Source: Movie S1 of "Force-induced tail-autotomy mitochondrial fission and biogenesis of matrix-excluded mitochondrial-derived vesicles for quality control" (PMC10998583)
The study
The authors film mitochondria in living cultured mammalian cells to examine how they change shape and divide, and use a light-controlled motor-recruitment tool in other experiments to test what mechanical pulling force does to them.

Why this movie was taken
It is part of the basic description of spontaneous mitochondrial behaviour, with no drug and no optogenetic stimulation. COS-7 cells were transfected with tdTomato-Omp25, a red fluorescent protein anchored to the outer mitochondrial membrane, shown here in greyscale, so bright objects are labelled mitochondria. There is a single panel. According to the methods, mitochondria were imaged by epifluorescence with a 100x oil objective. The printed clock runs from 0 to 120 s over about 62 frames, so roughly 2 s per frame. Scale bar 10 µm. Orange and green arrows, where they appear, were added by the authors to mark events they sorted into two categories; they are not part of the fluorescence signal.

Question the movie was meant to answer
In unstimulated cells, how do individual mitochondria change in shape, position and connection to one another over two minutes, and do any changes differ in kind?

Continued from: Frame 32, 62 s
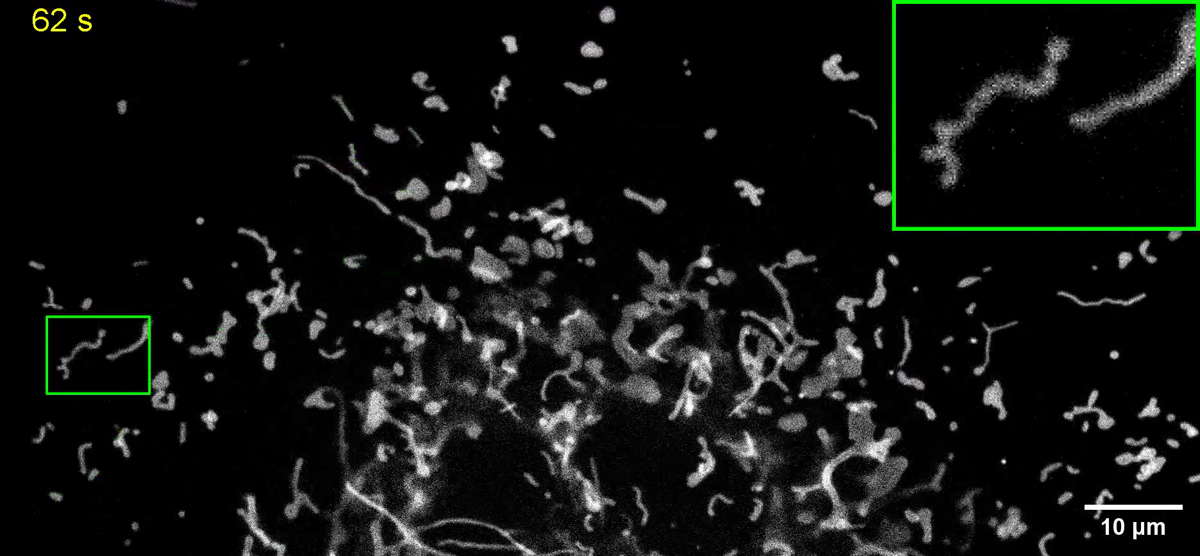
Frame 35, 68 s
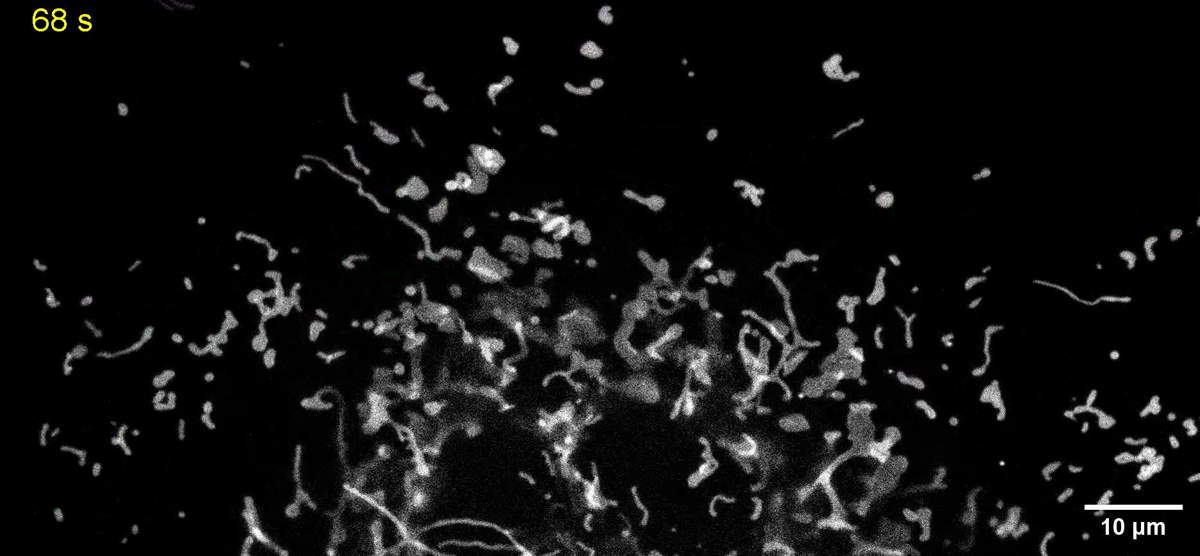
The wavy tubule on the sparse flank divides by what looks like another local cut under little tension. It is still winding at 64 s, but dims and thins near its inner end, and there it has parted by 66 s. Its outer end opens into a simple bend by 64 s, so it was folded rather than branched. Neither daughter runs off: the small one hardly moves, while the longer one thickens, shortens and curls, widening the gap to 1–2 µm by 68 s. A winding parent without drawing-out fits Drp1 constriction better than pulling, though Drp1 and ER are unlabelled.

Elsewhere, reshaping proceeds without division. A Y-shaped mitochondrion on the opposite flank loses most of one arm and the other, ending as a hook, while its slender neighbour becomes Y-shaped. Such reversible branches suggest motors pulling tubes that spring back when released. The far-side tubule travels about 2 µm toward the cell centre, straightening yet remaining intact. At the outer edge, the long-travelled freed tail folds at 64–66 s and then heads back toward the cell body, so motors of the opposite direction have probably taken over.

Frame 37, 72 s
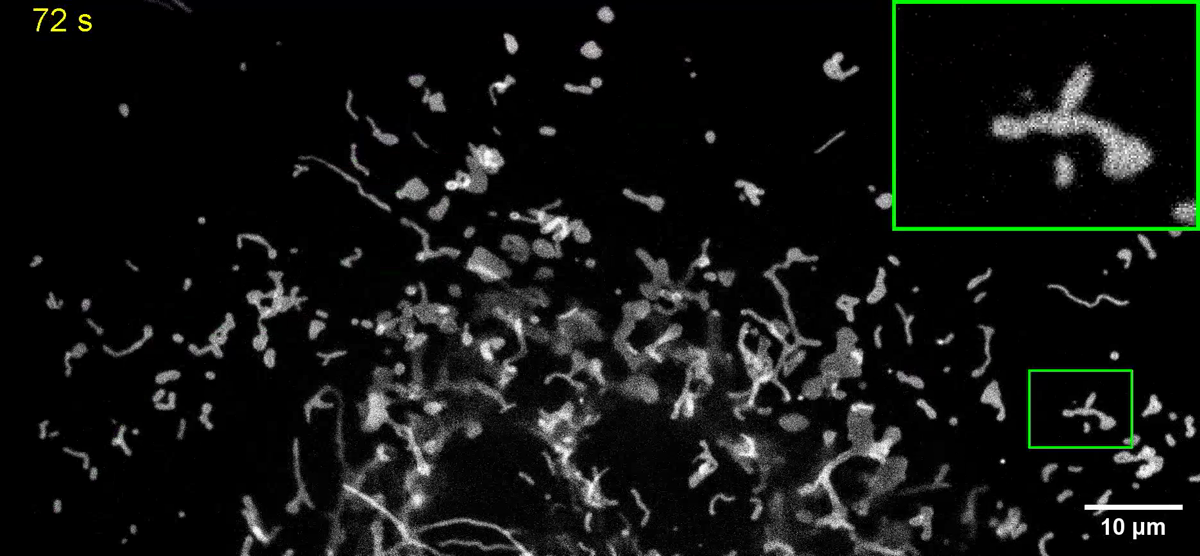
The far-side tubule shows again that a mitochondrion can absorb mechanical strain without dividing. Its leading end springs back about 1.3 µm by 70 s and then holds, while its rear stays put, so the nearly straight tube buckles into waves. This repeats the 38–40 s recoil and probably means that motors at the tip let go or were opposed. The freed tail at the outer edge meanwhile travels intact about 2.4 µm back toward the cell body, fast at first and then slowing. It had run outward before, so its direction has reversed, as expected when dynein-type motors win over kinesin-type ones.

The oval body left by the divisions at 56 and 58 s is being drawn out again: a new thin process grows from the end that lost its arm, toward that arm.

On the far side, a small fragment and the broader mitochondrion beside it look continuous at 70 and 72 s. This could be fusion, or overlap or a fragment-directed extension. The Y-shaped neighbour shortens an arm, again showing that branches are reversible.

The newly magnified branched mitochondrion is still continuous, with a bulbous end. A small body lies about 0.7 µm away, opposite its side arm.

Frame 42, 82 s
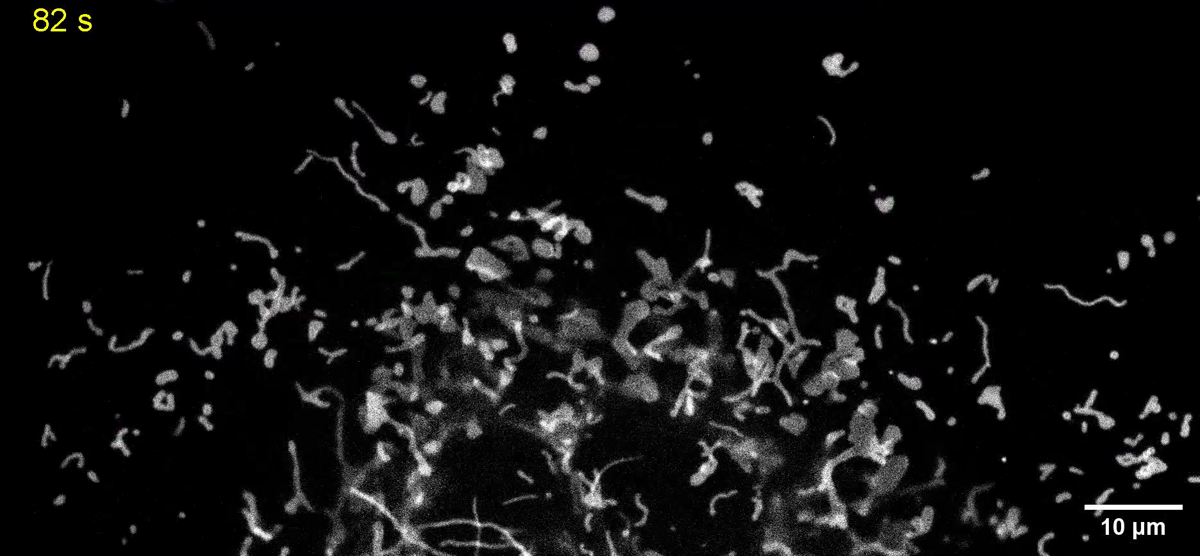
The boxed branched mitochondrion divides near one end by a local cut under little tension. A narrow neck sets off its small terminal knob at 74 s and is faint or broken at 76 s. The two are still nearly touching at 78 s, and clearly apart by 80 s. The roughly 1 µm daughter rounds up and barely moves, and the parent hardly recoils. A short neck without drawing-out fits Drp1 constriction, though Drp1 is unlabelled. The small body below stayed separate throughout, so it was not the product of this division.

The far-side tubule again bears strain without dividing: its leading end advances about 1.5 µm and straightens it at 76 s, then springs back about 1 µm by 78 s, and the waves return. The neighbouring Y-shaped mitochondrion loses its side arm by 74 s. The small fragment leaves its broad partner by 76 s, then at 82 s bridges it to a third, rod-like mitochondrion, so the three briefly look like one hook.

Near the outer edge, the oval body left by the 56 and 58 s divisions is drawn into a long, thin-tailed tadpole by 82 s, its new tail reaching beside the arm it lost. It probably is being pulled, but remains intact.

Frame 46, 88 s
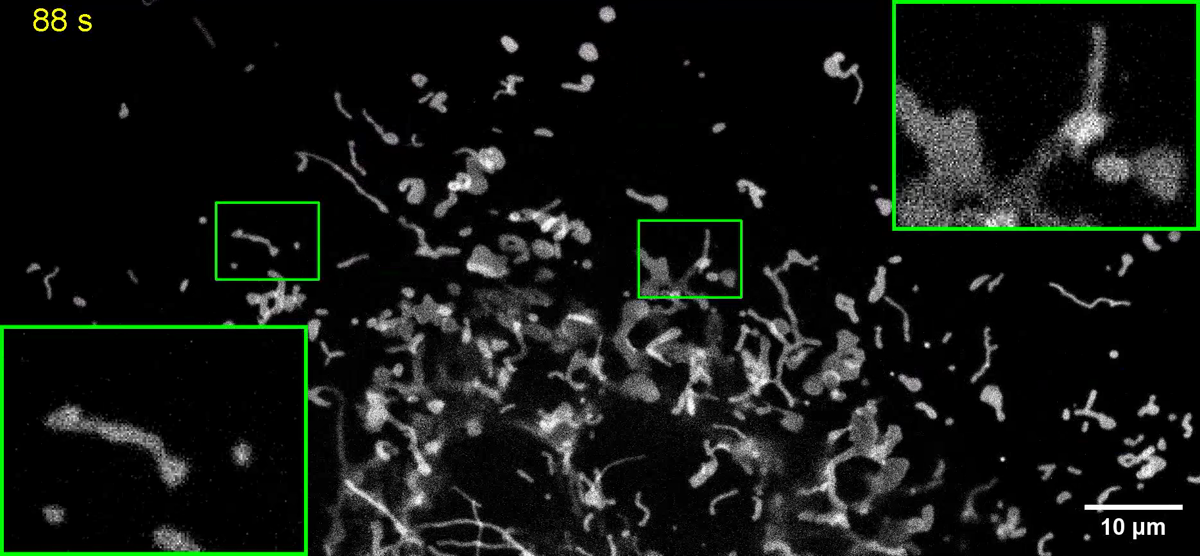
Contacts between mitochondria form and break without any clear division. On the far side, the hook seen at 82 s comes apart by 84 s, but its parts were separate mitochondria before. A broad body, a small fragment and a rod touched for one frame, and now the broad body is alone again at its earlier size while the fragment lies with the rod. A thin process appears there by 86 s. The fragment has thus switched neighbours within 8 s. This resembles the kiss-and-run encounters described in HeLa cells (PMC3359327), but an outer-membrane marker cannot tell whether any membranes fused.

Near the outer edge, the freed tail turns outward once more and travels about 5 µm to the C-shaped mitochondrion, fastest after 84 s at over 1 µm/s, as expected for motor transport. By 88 s its end meets that body; this could begin a fusion, but contact or overlap looks the same.

A straight tubule on the far side grows a side arm of about 1 µm by 86 s, probably drawn out by motors, without dividing. The two newly magnified mitochondria remain intact: a bent rod with knobbed ends, and an upright tubule rising from a bulb beside a closely apposed pair.

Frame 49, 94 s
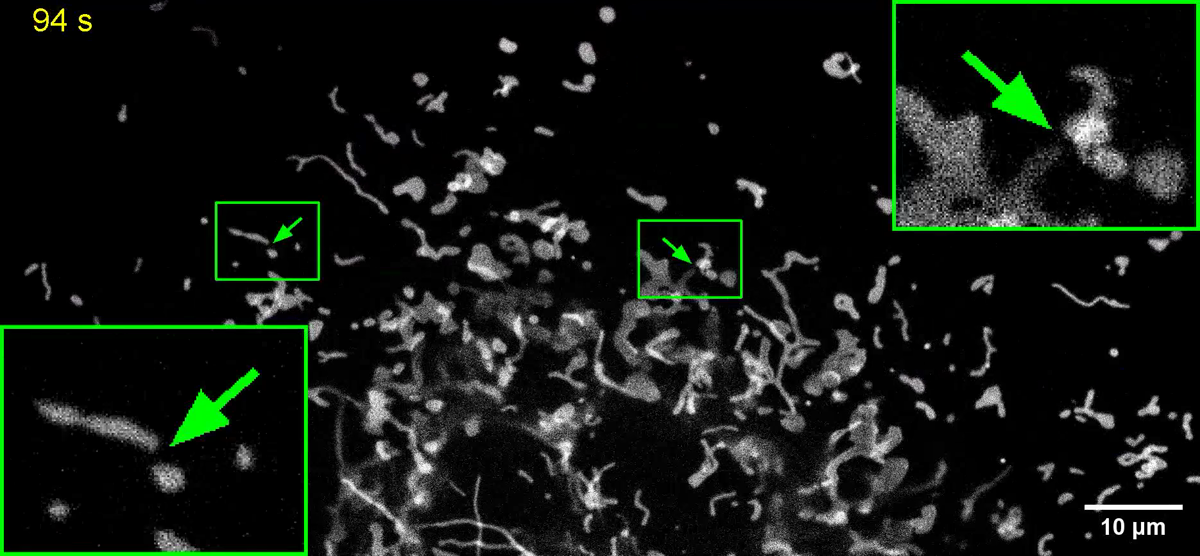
Two mitochondria now divide near a bulb, and in both the break looks like a local cut rather than a rupture under pull. In the sparse flank, the bent rod narrows behind its terminal knob at 90–92 s, and by 94 s the roughly 1 µm knob lies about 0.5 µm away as a separate sphere. The rod straightens, but neither daughter runs off.

Nearer the cell body, a broad, dim mitochondrion loses its arm's connection to the bright bulb by 94 s. The upright tubule on that bulb has already begun shortening by 92 s and then curls, so tension there was falling, not building. Both breaks fit Drp1 constriction, though Drp1 is unlabelled and the dim arm makes the second less certain. The bulb also reaches a small neighbouring body, which draws away from its former partner; whether they fuse is unresolved.

At the outer edge, the arriving rod now lies across the C-shaped mitochondrion, favouring crossing over the fusion I considered at 88 s.

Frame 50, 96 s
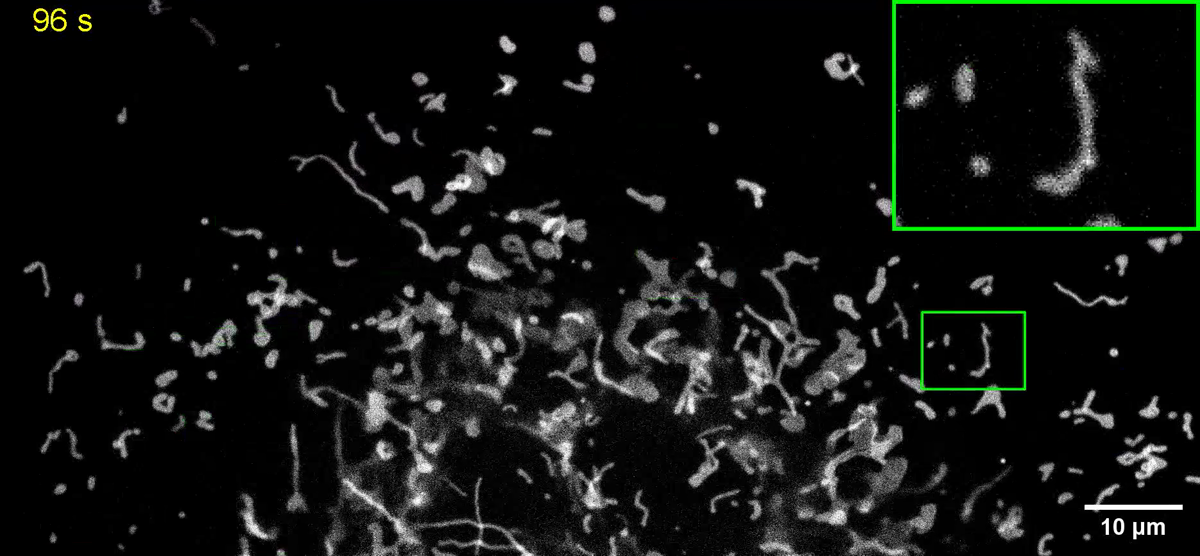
Branch growth and loss continue without any new definite division. On the far side, a slender Y-shaped mitochondrion lengthens its side arm from about 0.8 to 1.6 µm, probably because motors drew membrane along another track. The newly magnified tubule, probably the one that grew a side arm by 86 s, no longer shows that spur halfway along its upper shaft. A short projection now sits near its tip, so the arm either slid along the tubule or retracted as the tip bent. This J-shaped mitochondrion is continuous, with a slimmer shaft and thicker foot; a slight waist below its tip is too weak to call constriction.

The far-side long tubule flicks its outer tip sideways by about 0.9 µm while its inner end holds, again bending without breaking. On the sparse flank, the rod that lost its knob shortens and pulls back, widening the gap from about 0.5 to 1.3 µm while the knob stays put. The separation is therefore real, and a little tension was released with it. Near the outer edge, the tadpole's tail has shortened and now ends in a small knob on a thin neck, a possible site for the next cut.

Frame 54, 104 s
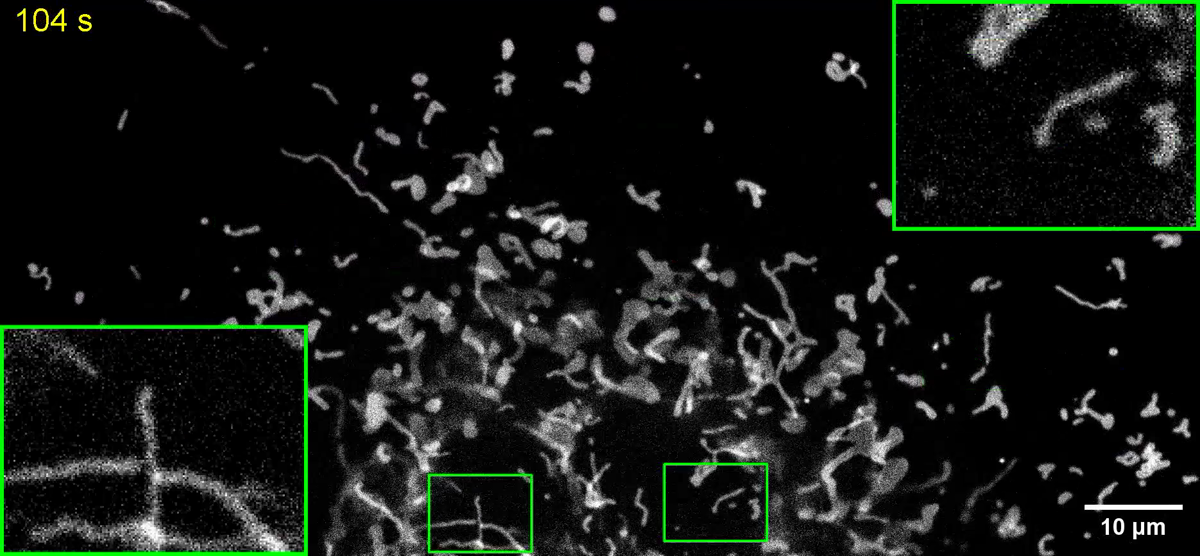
Two mitochondria lose one end by what look like local cuts. Near the outer edge, the tadpole that regrew from the oval body sheds its terminal knob at 98 s, at the thin neck seen at 96 s. The knob, just under 1 µm across, lies about 0.7 µm away and drifts little farther, while the tail stump retracts into a second bulb on the body. The tail was longest at about 82 s and had been shortening since, so peak stretching did not break it.

The J-shaped mitochondrion then divides where its slim shaft meets the thicker foot. A notch appears there at 98 s, deepens at 100 s, and by 102 s the foot is a separate short rod a few tenths of a µm away. The shaft's tip advances roughly 0.6 µm past its side spur after 98 s, so some pulling is possible, but the cut end hardly recoils and no thread is drawn out. Short necks parting within a few seconds fit Drp1 constriction in both, though Drp1 is unlabelled.

Nearby, the three clustered mitochondria separate at 100 s; the rod comes away, while a small piece stays against the broad body, so any fusion is unproven. In the upper periphery, a short rod grows a side arm without dividing. The newly magnified bent rod and crossing tubules are intact; whether the latter share membrane is unresolved.

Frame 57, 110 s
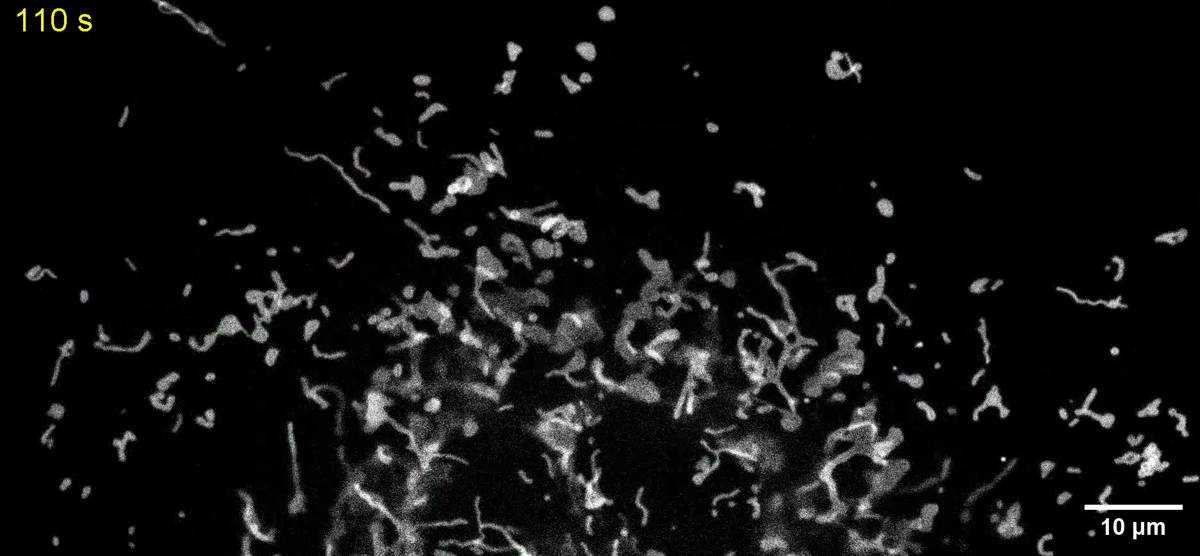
Two more mitochondria divide, both by what look like local cuts under little tension. In the crossing tubules near the cell body, one arm meets the upright tubule at a faint, narrow junction at 104 s. Its gap is about 0.4 µm at 106 s, 0.6 µm at 108 s and 1 µm at 110 s. The opposite arm stays attached, so the break removes one branch from a junction. The slight retraction suggests some released tension, but no thread is drawn out. Membrane continuity beforehand was uncertain, so parting of abutting tubules remains possible.

The bent rod nearby is whole at 106 s. By 108 s its hooked tip is a separate body of about 0.5 µm, only a few tenths of a µm away, and neither daughter runs off. Both breaks fit Drp1 constriction, though Drp1 is unlabelled.

At the top edge, the reverse may be happening: a bright mitochondrion and a dimmer one, still about 1 µm apart at 104 s, meet end to end by 106 s and overlap by 108 s. Fusion and mere overlap look the same so far. On the sparse flank, a tiny rod swivels back and forth without net travel, probably from loose tethering or jostling.

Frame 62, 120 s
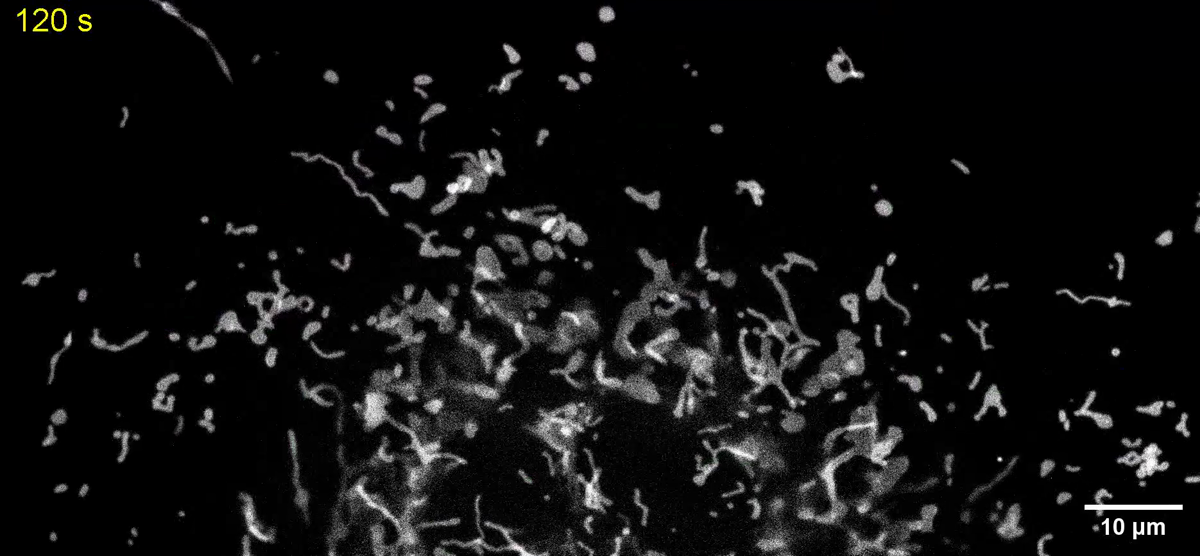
Motor pulling and relaxation both shape these last seconds, mainly in the periphery. At the top edge, the two mitochondria that met at 106 s stay joined or overlapped. The outer tip moves about 3–4 µm, mostly after 116 s, near 1 µm/s, and the doubled stretch opens into one thin tube with small swellings. The segment that was dimmer when separate is now about as bright as the rest, as expected if the outer membranes have fused and the marker has spread. Focus or overlap could mimic this, so fusion is only probable. Beading fits membrane under tension, yet the tube remains joined.

Other pairs part. In the crossing tubules, the remaining side arm leaves the upright one by 116 s, so these may have been abutting tubules. At the outer flank, a round body detaches at 114 s from the neighbour it had touched since about 90 s. Both keep the sizes they had before meeting, so this is release after contact, neither division nor lasting fusion; the round body then leaves the field.

The arm torn off at 56 s gathers into a sphere by 114 s, a slender far-side tubule shortens into a small Y, and the long tubule there buckles again.

Over two minutes, the breaks suggest two kinds: many local cuts with daughters staying close, and fewer after stretching, with one daughter drawn away. Whether Drp1 acts in both cannot be seen here.

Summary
Mitochondria in these cells are deformable tubules and bodies that are moved, drawn out and divided. Many stay near their sites, mainly among the crowded central mitochondria, while thin peripheral ones bend, branch and run at up to about 1.5 µm/s, probably pulled by microtubule motors.

A mitochondrion near the cell body first loses its terminal bulb at a neck (16 s). At the outer edge, a stretched tadpole-shaped one breaks (18 s), and its tail travels more than 15 µm away by 34 s. The tail later runs on, reverses toward the cell body, and from 88 s lies against a C-shaped mitochondrion. A second stretched mitochondrion breaks at 56 s. Its body apparently divides locally at 58 s, regrows a thin tail, and sheds a knob from it at 98 s; the torn-off arm ends as a sphere.

The other later breaks are mostly local: a slender tubule at 60 s, then others at 66, 80, 94, 102 and 108 s, with less certain cases at 94 s and in crossing tubules at 106 and 116 s. The slender tubule's halves remain separate at 120 s. Meanwhile branches grow and retract, a far-side tubule straightens and buckles without breaking, and neighbours repeatedly touch and part, which can look like division in a single frame. At the top edge, two mitochondria meet at 106 s and stay joined.

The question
Individual mitochondria bend, extend, retract, run, pause, reverse and divide within seconds, and the divisions do differ in kind. Most are local: a short neck parts, with little drawing-out, and the daughters stay close (58–60, 74–80 and 98–102 s). Fewer, two clear cases, follow stretching of one end against a stationary body, after which that end moves away (8–20 and 24–58 s).

The movie answers the question partly. The difference in shape and motion is clear in the best examples, but some cases are ambiguous and the 16 s break also released some tension. One fusion is probable, none certain. With neither Drp1, ER nor motors labelled, it cannot show whether the two kinds use different machinery.

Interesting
1. Local cuts often release a terminal knob of about 0.5–1.3 µm (16, 80, 94, 98 and 108 s). This could be disposal of damaged material, or simply a neck that is easy to cut. The pattern is fairly sure, disposal a guess. Test: image Drp1, membrane potential, mtDNA and lysosomes, and follow the knobs' fate.

2. Strain alone often fails to divide mitochondria. The far-side tubule repeatedly straightens and buckles, and the regrown tail holds while longest, at about 82 s, then loses its knob at 98 s after shortening. Division may need a threshold of tension, a stationary anchor or a weakened site. The survival is clear, its cause unknown. Test: apply graded optogenetic pulling with a tension probe, with and without Drp1.

3. Many probable divisions but only one probable lasting fusion appeared. In the top-edge pair, the dimmer partner brightens toward the other after they meet, as shared outer membrane would predict; several other contacts simply part. Fission may outpace fusion here, perhaps because of Omp25 overexpression. Confidence is low, since focus and overlap can mimic sharing and two minutes is short. Test: track photoactivated matrix GFP at several Omp25 expression levels.

